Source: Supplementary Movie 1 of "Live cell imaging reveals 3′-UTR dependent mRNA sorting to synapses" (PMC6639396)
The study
The authors film single mRNA granules in dendrites of cultured rat hippocampal neurons, and test what the 3′-UTR of Rgs4 mRNA, neuronal activity and the RNA-binding protein Staufen2 do in their transport.

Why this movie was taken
It is part of the basic description of how reporter mRNA granules behave in dendrites. The neuron (15 days in vitro, no drug treatment mentioned) was transfected with a reporter mRNA carrying MS2 stem-loops and the Rgs4 3′-UTR, and with the MS2 coat protein fused to GFP (tdMCP-GFP), which binds the stem-loops. Single panel, one dendrite, GFP channel only, shown in inverted grey: darker means more GFP. Granules appear as small dark spots; unbound coat protein can add background. Green arrowheads were added by the authors to point out granules. Spinning disk microscope, about 15.3 frames per second; the printed clock runs from 0 to 29.923 s, and playback is 2x real time. Scale bar 10 µm. The frames do not label which end of the dendrite is nearer the cell body.

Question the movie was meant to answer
Do the reporter mRNA granules in this dendrite change position over half a minute, and if so, how?

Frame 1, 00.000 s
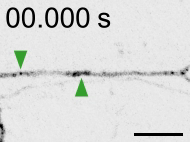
This hippocampal neuron exports its reporter mRNA into its dendrites packaged with proteins as granules, the form in which neurons supply distant synapses with transcripts for local translation. The coat protein tdMCP-GFP binds the MS2 stem-loops, so each granule collects many GFPs and stands out from the diffuse, unbound coat protein that fills the cytoplasm. In other work, such granules are carried along microtubules by kinesins and dynein; because about half the microtubules in cultured hippocampal dendrites point minus-end out (PMC5746200), one granule can run either way, reverse, or stall. The Rgs4 3′-UTR on the reporter carries structures that bind Staufen2 (PMC8657808). The experiment asks whether granules in this unstimulated dendrite stay put or travel over half a minute.

At the start, about 39 µm of dendrite is in view, ending in a fork. One marked granule is a compact, isolated spot. The other arrowhead, some 12 µm nearer the fork, points to a dense stretch several micrometres long, where several granules probably crowd together, though a thicker shaft holding more free coat protein could contribute. More spots lie close to the fork. A single frame cannot tell anchored granules from moving ones. The frames do not label the cell body, but the authors' legend says these arrowheads mark anterograde movement, so it gives the outward direction once the marked granules move.

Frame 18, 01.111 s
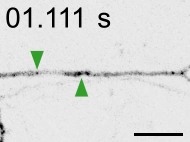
One granule is now clearly travelling: the marked, isolated spot runs about 3.4 µm toward the fork in 1.1 s, close to 3 µm/s, without a visible pause or reversal. A diffusing granule would wander back and forth, so this nearly even progress points to a motor pulling it along a microtubule. The authors' legend calls this movement anterograde, so the fork should lie away from the cell body. Kinesin on a plus-end-out microtubule or dynein on a minus-end-out one could drive it. The speed is far above the averages of 0.1 to 0.2 µm/s reported for MS2-tagged BDNF and CamKII mRNA granules in resting neurons (PMC10914971), though slower imaging favours slow movers. The granule fades briefly before returning, probably because it leaves focus or loses contrast against free coat protein.

Inside the dense stretch, a strong granule also creeps about 0.9 µm toward the fork, near 0.8 µm/s, approaching the place marked by the second arrowhead. It stays one continuous spot, so it is probably a real, slower movement and not a flicker between neighbours. The spots near the fork hold position, as does one behind the runner, so the whole dendrite is not sliding. Neighbouring granules therefore behave differently, probably because some are motor-engaged and others are tethered or stalled.

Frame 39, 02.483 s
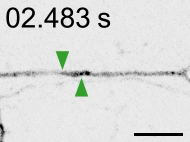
The marked granule stays on its one-way run and now reaches the near edge of the dense stretch, covering a further 5.2 µm toward the fork in 1.4 s. Its pace is steady at roughly 3 to 4 µm/s with no pause or reversal, so about 8.6 µm have been covered since the start. That persistence strengthens the case for continuous motor transport, probably with several motors sharing the load so that one letting go does not stop the cargo. The spot weakens where the shaft itself is palest, so it probably dips out of focus there, but it can still be followed to the edge of the crowd.

The creeping granule in the dense stretch continues another 0.4 µm, reaches the place marked by the second arrowhead at about 1.8 s, and stops. It has covered some 1.3 µm in one direction, so it is probably the second marked granule itself, making a short, slow run before stalling. The neighbouring spots hold their places while their relative intensity flickers, and are probably anchored or stalled. Whether the runner will pass them, join them or stop is not yet visible.

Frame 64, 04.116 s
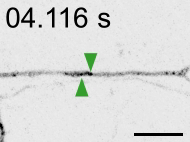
The travelling granule runs straight through the crowded stretch without stopping or joining it. It covers about 5.8 µm toward the fork in 1.6 s, near 3.5 µm/s throughout, bringing its run to roughly 14 µm in 4.1 s. It is a distinct spot again as it enters, coincides with the second marked granule at about 3.6 s, and emerges to reach the far edge of the crowd. While spots overlap its identity rests partly on the authors' arrowhead, but the unchanged pace on both sides favours one granule passing through over a hand-off between neighbours.

The second marked granule stays put as the runner passes, so it is neither pushed nor picked up. The two probably occupy different positions across the shaft, with the runner's motors on one of several parallel microtubules and the stationary granule tethered or detached from motors. A general cytoplasmic flow would have carried both, so transport here is selective for individual granules.

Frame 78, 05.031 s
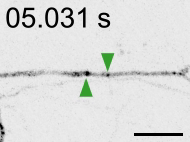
The travelling granule stays coupled to its motors after leaving the crowd, covering another 3.4 µm toward the fork in 0.9 s, close to 3.8 µm/s. Its run is now about 17 µm in 5 s with no visible pause or reversal. Ahead of the crowd it again stands out as a single spot, which strengthens the reading that one granule passed through.

The second marked granule sets off again after standing still for about 2.3 s, moving roughly 1 µm in the same direction at about 1 µm/s. By about 4.9 s it meets a neighbour at the crowd's far edge, and the pair appear as one larger, stronger spot. Their GFP signals would add whether they have docked or merely overlap within the resolution limit. Its creep in the first two seconds, the standstill and this restart look like stop-and-go transport: the granule was probably only paused, not permanently tethered. It moves slowly, perhaps against drag or a residual tether; diffusion over so short a distance is not excluded.

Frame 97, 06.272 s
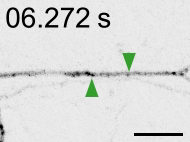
The second marked granule passes its neighbour at the crowd's far edge and moves on, so the merged spot at 5 s was overlap, not lasting docking. By about 6.1 s the pair separates: the neighbour stays in place while the marked granule lies about 1 µm ahead, along the opposite side of the shaft. It has advanced about 1.2 µm at a steady 0.9 µm/s, making roughly 2 µm in one direction since it restarted. That makes diffusion less likely and favours slow motor transport, perhaps with fewer engaged motors or more drag than the runner.

The runner remains on its track, adding 4.3 µm at about 3.5 µm/s for some 21 µm in 6.3 s; its spot is fainter but can be followed without a break. Two granules thus travel toward the fork together at nearly fourfold different speeds, while others stay still, so speed is probably set granule by granule.

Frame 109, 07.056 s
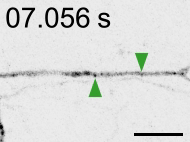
The second marked granule has now left the crowd, travelling as a compact, isolated spot along one edge of the shaft while its former neighbour stays behind. It advances about 0.7 µm in 0.8 s with no visible pause, still near 0.9 µm/s, for about 2.7 µm since it began moving. Its speed does not rise on leaving the crowd, which weakens drag or a tether within the crowd as the reason it is slow. The limit more probably travels with the granule, perhaps a different motor set or a larger load.

The runner stays on its track toward the fork, adding about 2.5 µm at roughly 3.2 µm/s, for some 24 µm in 7.1 s. Its spot is intermittently clearer than before, supporting its identity. It may slow slightly late in the interval, but that is within the uncertainty of locating so faint a granule. The spots near the fork, about 7 µm ahead, remain in place, so transport is still selective.

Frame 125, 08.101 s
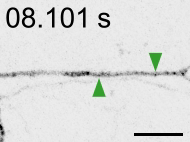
The fast granule loses its steady pace for the first time. It runs at nearly 4 µm/s until about 7.6 s, slows, makes almost no progress between about 7.8 and 7.9 s, then edges forward at roughly 1.5 µm/s. It covers about 2.8 µm toward the fork, for some 27 µm in 8.1 s, and does not reverse. Because it still stands out as a small spot in the slower phase, the slowing is probably real, although the hesitation is only a couple of frames long. Probably some motors let go or met an obstacle, or the granule is nearing the end of a microtubule. The stationary spots close to the fork are still about 4 µm ahead, so it has not slowed by joining them.

The second marked granule continues at about 0.7 µm/s, adding 0.8 µm for 3.5 µm in total. It is weaker than before but forms an unbroken track, now about 1 µm short of a weak stationary granule ahead. Its former neighbour stays strong and fixed at the crowd's edge.

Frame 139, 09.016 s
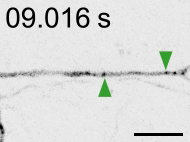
The fast granule recovers from its brief hesitation but runs more slowly than before, advancing about 2.1 µm toward the fork at a fairly even 2.3 µm/s, for some 29 µm in 9 s. It does not pause or reverse, so it did not fall off its track for long: its motors probably re-engaged or it switched microtubules, perhaps with fewer motors pulling or more resistance. The spot is now clear and strong, about 1.8 µm short of the first stationary granule near the fork, which has not moved.

The second marked granule adds about 1.2 µm at roughly 1.3 µm/s, for nearly 5 µm in total, and looks stronger because from about 8.5 s it overlaps the weak stationary granule that lay ahead of it. It may have sped up, but the overlap blurs its exact position, and averaged since 7.1 s it still moves at about 1 µm/s. The two marked granules' speeds now differ less than twofold, so a granule's pace is probably not a fixed property of its motor set or load.

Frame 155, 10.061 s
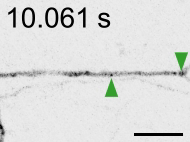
The fast granule's motors are back near full pace, and it runs past a stationary granule to reach the fork. It advances about 3.2 µm at a fairly even 3.1 µm/s, for some 32 µm in 10 s. It overlaps the first fixed spot near the fork at about 9.5 s as one strong spot, then separates, leaving that granule in place. Again the unchanged speed favours passing over docking or a hand-off, though identity is ambiguous during the overlap. It now lies almost on top of the next spot, at the branch point, so which branch it takes, or whether it stops, is not yet visible. The recovery suggests the slowing was a temporary obstacle or microtubule switch, not lasting loss of motors.

The second marked granule adds about 1.4 µm at a steady 1.3 µm/s, for some 6.3 µm, and draws clear of the weak granule it had met. That granule is left behind about 0.7 µm nearer the fork than before, so a short shared ride or an exchange of identities during the overlap cannot be excluded. The sustained pace supports a real speed-up, probably from changed motor engagement or track conditions. The crowd behind it stays put.

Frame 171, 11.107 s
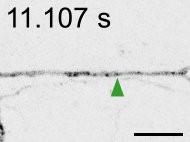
The fast granule passes through the branch point and enters one daughter dendrite, so its motors keep hold of a track that continues beyond the fork. It separates from the stationary spots there and turns into the branch that bends toward the side of the shaft carrying the second marked granule, still moving at roughly 2.5 to 3 µm/s. By about 10.9 s it leaves the field, after some 34 µm in under 11 s, without a visible reversal. The spots at the fork stay behind, so the branch point did not capture this granule. Branch choice probably depends on which microtubule it was riding, but one passage cannot show whether that choice is regulated.

The second marked granule adds about 1.2 µm at a steady 1.2 µm/s, for some 7.5 µm, supporting a lasting speed-up. A stronger spot stands out about 2 µm behind it: this is the granule it overtook between about 8.5 and 9.5 s, now stationary again. The crowd remains in place.

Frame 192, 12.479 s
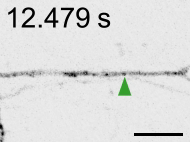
The second marked granule stays coupled to its motors and moves along the shaft alone now that the fast granule has left. It advances about 1.5 µm toward the fork in 1.4 s, an even 1.1 µm/s with no visible pause or reversal, for some 9 µm in the 8.4 s since it started. It fades at times but ends as a compact spot at the shaft's edge, which supports the authors' tracking. The small speed-up noted since about 8 s now looks modest: this granule has held close to 1 µm/s for most of its run, as if pulled by a slower motor set or against more drag than the fast one.

The stronger spot behind it has not moved, so the gap has grown from about 2 to 3.6 µm. It is probably a stationary granule that the marked one passed near 9.4 s, making its apparent brightening around then partly overlap. The crowd flickers but stays in place.

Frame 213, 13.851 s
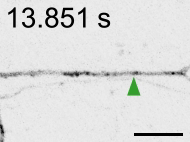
The second marked granule keeps its motor-driven run toward the fork and may be picking up pace. It advances about 1.9 µm in 1.4 s, at roughly 1.1 µm/s until about 13.2 s and then nearer 1.6 µm/s, without a visible pause or reversal, for some 11 µm since it started. The change is modest and the granule is faint midway, so its speed there rests partly on the arrowhead. If real, it probably reflects more motors engaging or less resistance on the track, and it again argues against a speed fixed by the granule's motor set.

By 13.9 s the granule reaches weak spots that were already ahead of it, and together they appear as one stronger patch. This is probably overlap, as in its earlier encounters, but docking cannot be excluded until it separates. The stationary granule behind it, now about 5.4 µm away, has weakened without moving, and the crowd holds its place.

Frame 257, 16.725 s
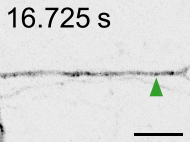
The second marked granule keeps its motors engaged and holds the faster pace that was only tentative at 13.9 s. It advances about 4.6 µm toward the fork in 2.9 s, an even 1.6 µm/s with no visible pause or reversal, for some 15.5 µm since it restarted. The rise from about 1 µm/s now lasts for several micrometres and probably reflects more motors engaged or a freer microtubule. The stronger patch at 13.9 s was overlap: by about 15.3 s weak signal stays behind while the granule moves ahead as a small spot.

At the fork, a granule that had rested by the branch point starts to move the other way, toward the cell body. From about 14.2 to 15.4 s it covers 1.5 µm at roughly 1.2 µm/s and joins the strongest stationary spot, whose GFP signal rises by about a quarter and stays high. Transport in this dendrite is therefore bidirectional, and granules near the fork are paused, not permanently anchored. Whether the pair docked or only overlaps cannot be told. The marked granule is now about 3 µm short of them; the crowd still holds its place.

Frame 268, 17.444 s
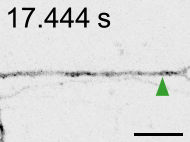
Two granules are now being pulled toward each other. The second marked granule advances about 1.3 µm toward the fork in 0.7 s, at 1.7 to 1.8 µm/s with no visible pause or reversal, for nearly 17 µm since it restarted. Ahead of it, the strongest spot near the fork comes apart at about 17.1 s: one granule leaves it toward the cell body and covers nearly 1 µm, while a weaker stationary spot remains. The signal spreads along the patch because a granule is moving out of the spot, so the stop that began about 1.7 s earlier, when two granules merged there, was at least partly temporary. Which of the two leaves cannot be told.

A weaker spot closer to the branch point shifts the same way, about 0.7 µm. Several granules may thus have engaged motors in the inward direction within a second, perhaps by chance or on shared tracks. The marked granule is faint beside these neighbours and lies within about 1 µm of the oncoming one, so they are about to overlap. The crowd farther back stays in place.

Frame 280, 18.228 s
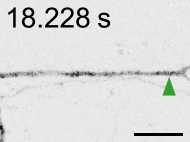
The second marked granule and the granule running toward the cell body pass each other. They overlap at about 17.7 s and then separate, the marked one a further 1.4 µm toward the fork at close to 1.8 µm/s, the other about 1.9 µm away from it at 2.3 µm/s. Neither visibly stops, which suggests that they ride different microtubules, probably of opposite polarity or with different motors. A swap of identity at the crossing would require both to reverse at once and is less likely.

The marked granule, now about 18 µm from where it restarted, lies inside the group near the branch point, about 3 µm short of the fork. There it cannot be separated cleanly from its neighbours, so its pace rests largely on the authors' arrowhead, and a brief pause or hand-off is possible. GFP signal evens out along the patch because granules are moving through it in both directions; this does not show granules fusing or dispersing. The crowd farther back flickers but stays in place, apart from a brief excursion of about 1 µm by signal at its far edge.

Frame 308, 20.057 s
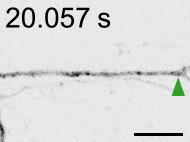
The second marked granule gets through the group near the branch point without being captured, while another granule completes a long run toward the cell body. The marked one advances about 1.9 µm in 1.8 s, for some 20 µm in total, and is again a distinct spot at the far end of the patch, although a hand-off during the overlap cannot be excluded. Its pace falls from about 1.8 to 1.0 µm/s, with no visible pause or reversal; probably fewer motors are engaged, or crowding and microtubule organisation near the fork add resistance. It is about 1 µm short of the branch point, with its branch undecided.

The inward runner covers a further 3.9 µm at about 2.1 µm/s and by about 20.1 s reaches the weak stationary spot 8 µm behind the marked granule, which strengthens because the two overlap. Since 17.1 s it has travelled more than 6 µm without a visible reversal. A weaker granule follows it for about 3.5 µm at nearly 2 µm/s. Inward transport is therefore also motor-like and persistent. The crowd holds its place.

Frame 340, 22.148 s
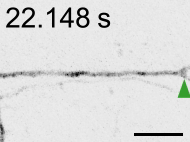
The second marked granule reaches the branch point and halts at the mouth of one daughter dendrite. It covers about 1.2 µm in 2.1 s, slowing from roughly 0.9 µm/s to almost no progress after about 21.8 s, for some 21 µm in total. A small spot sits where the arrowhead points, so the stop does not rest on the annotation alone. Its motors may be switching microtubules or meeting resistance at the junction.

Elsewhere the traffic runs both ways. Between about 20.0 and 20.6 s the former neighbour at the crowd's far edge, in place since 6 s, runs about 1.4 µm toward the cell body at near 2 µm/s and stops inside the crowd; it had been stalled, not anchored. From about 20.5 s a weak granule enters at the end opposite the fork and travels some 3.5 µm outward at about 2.2 µm/s. From about 21.6 s a granule at the spot where the inward runner arrived moves about 1 µm back toward the fork; if it is the same one, it paused and reversed. This fits mixed microtubule polarity or opposing motors, and excludes flow or drift of the whole dendrite.

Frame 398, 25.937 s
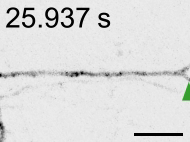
The second marked granule halts at the branch point for about 3 s, then restarts and enters a daughter dendrite, so the junction delays this mRNA without capturing it. A small spot stays at the mouth of the branch from about 21.8 to 24.7 s and is gone once the granule moves on; it then covers roughly 1.1 µm by 25.9 s, near 1 µm/s, for some 22 µm in total. It takes the same branch as the fast granule, which passed without such a stop. The motors probably let go or stalled before engaging a microtubule running into that branch; two matching choices cannot show active sorting.

The weak granule that entered at the opposite end continues outward at about 2.4 µm/s to roughly 9 µm from that end by 23.9 s, then becomes too faint to follow surely toward the crowd. The granule that had turned back toward the fork reverses again by about 22.4 s and returns 1 µm to its site, a true back-and-forth. Another, between crowd and fork, advances about 1.3 µm outward between 23.5 and 25 s. The granule that ran into the crowd stays there.

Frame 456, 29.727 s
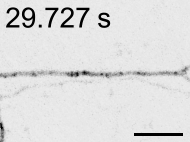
A new granule now repeats the fast granule's run: it enters at the end opposite the fork at about 26.0 s and travels toward the fork at near 3 µm/s without a visible pause or reversal, matching the first runner on the same stretch. It overlaps a weak stationary granule at about 28.1 to 28.5 s and then emerges beyond it, much fainter, still moving at about 2.7 µm/s, for some 10 µm by 29.7 s. It therefore passes that granule; the first runner also faded in this pale stretch, which suggests that the shaft lies partly out of focus there.

The second marked granule continues along the daughter dendrite at roughly 1.2 µm/s, judged from its arrowhead, and leaves view by about 27.2 s. Between crowd and fork, the granule that had advanced until 25 s turns round and drifts about 3 µm toward the cell body at roughly 1 µm/s. From about 28.3 s a weak granule leaves the crowd's fork side and covers some 3 µm outward at 2.5 µm/s; it may be the weak one that entered near 20.5 s, but the link through the crowd is uncertain. Most of the crowd stays in place.

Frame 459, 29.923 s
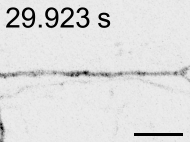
The third runner is still being pulled outward in these last 0.2 s: its faint spot moves on by roughly 0.5 to 1 µm, as expected at about 3 µm/s, and it ends some 11 µm from where it entered, short of the crowd. The strongest granule at the crowd's fork-side edge and the spot just before the branch point hold position; the interval is too short to tell tethering from a brief stall. The crowd's other spots blur and separate again, within the usual flicker.

The movie's answer is that single granules do change position, the two marked ones crossing 34 and more than 20 µm at 1 to 4 µm/s toward the fork, which the authors' legend calls anterograde. Unmarked granules also run toward the cell body, some reverse, and others pause for seconds. This fits intermittent motor engagement on tracks of both polarities. One dendrite without a control cannot show the role of the Rgs4 3′-UTR or Staufen2. Nor is there a coat-protein-only neuron here, which matters because MS2 coat protein alone can form spots, mostly confined (PMC10914971).

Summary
This neuron packages reporter mRNA with proteins into granules that tdMCP-GFP makes visible. Probably each granule alternates between microtubule motors and a stalled or tethered state. From 0 s one granule ran toward the fork, the anterograde direction in the authors' legend, at 3 to 4 µm/s, crossed a crowd of mostly stationary granules by 4.1 s, hesitated near 7.8 s, and left through a daughter dendrite by about 10.9 s after some 34 µm. A second granule crept about 1.3 µm by 1.8 s, stood still until 4.1 s, moved the same way at 1 to 1.8 µm/s, halted at the fork from about 21.8 to 24.7 s, entered the same branch and left by about 27.2 s. Unmarked granules ran the other way: 1.5 µm near the fork at 14.2 to 15.4 s, more than 6 µm at 2.2 µm/s from 17.1 to 20.1 s, passing the second granule, and 1.4 µm into the crowd at 20.0 to 20.6 s. Another, between crowd and fork, moved outward and then about 3 µm back by 29 s. A weak granule entered near 20.5 s at over 2 µm/s, and a strong one at 26.0 s, still running some 11 µm on at the end. The crowd as a whole kept its place. Where tracks cross other granules, identity is less certain.

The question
Yes: some granules change position, by long directed runs with pauses, speed changes and some reversals, while most neighbours stay at any moment. The frames at 0, 1.1, 4.1, 6.3 and 10.1 s show the fast run; 6.3, 11.1, 18.2 and 25.9 s the slower one and its passage past the fork; those between 17.1 and 20.1 s the main opposite run. Simultaneous opposite runs, and a crowd still in place at 29.9 s, rule out whole-dendrite drift. The mechanism is answered only partly: persistence favours motors over diffusion, but no motor or microtubule is labelled. The roles of the Rgs4 3′-UTR and Staufen2 are not answered, and there is no coat-protein-only control.

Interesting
The crowd occupies the same few micrometres from 0 to 29.9 s, yet one granule left it, one ran into it and another passed through; a weak one left it near 28.3 s. It could be a docking site with exchange, perhaps near synapses. I am confident that it persists, but not about its cause, since a thicker shaft would also look dense. A volume marker with a synaptic label, filmed for longer, would test this.

Two granules passed each other near 17.7 s at about 1.8 and 2.2 µm/s without stopping. In other work, dendritic microtubules form bundles of opposite polarity (PMC5746200), so each may have had its own track. I am fairly sure of the crossing, less of the tracks; motor or microtubule labels would test it.

The second granule changed speed within one run, from about 1 to 1.8 and back to 1 µm/s, so pace is probably not fixed by its cargo. I am moderately sure, because its track is ambiguous near 18 s.

The branch point delayed the second granule for about 3 s but not the first, and both took the same branch. Microtubule switching could explain the delay. Two granules make this a weak hint; counting branch choices and pauses over many granules, with plus-end tracking, would test it.

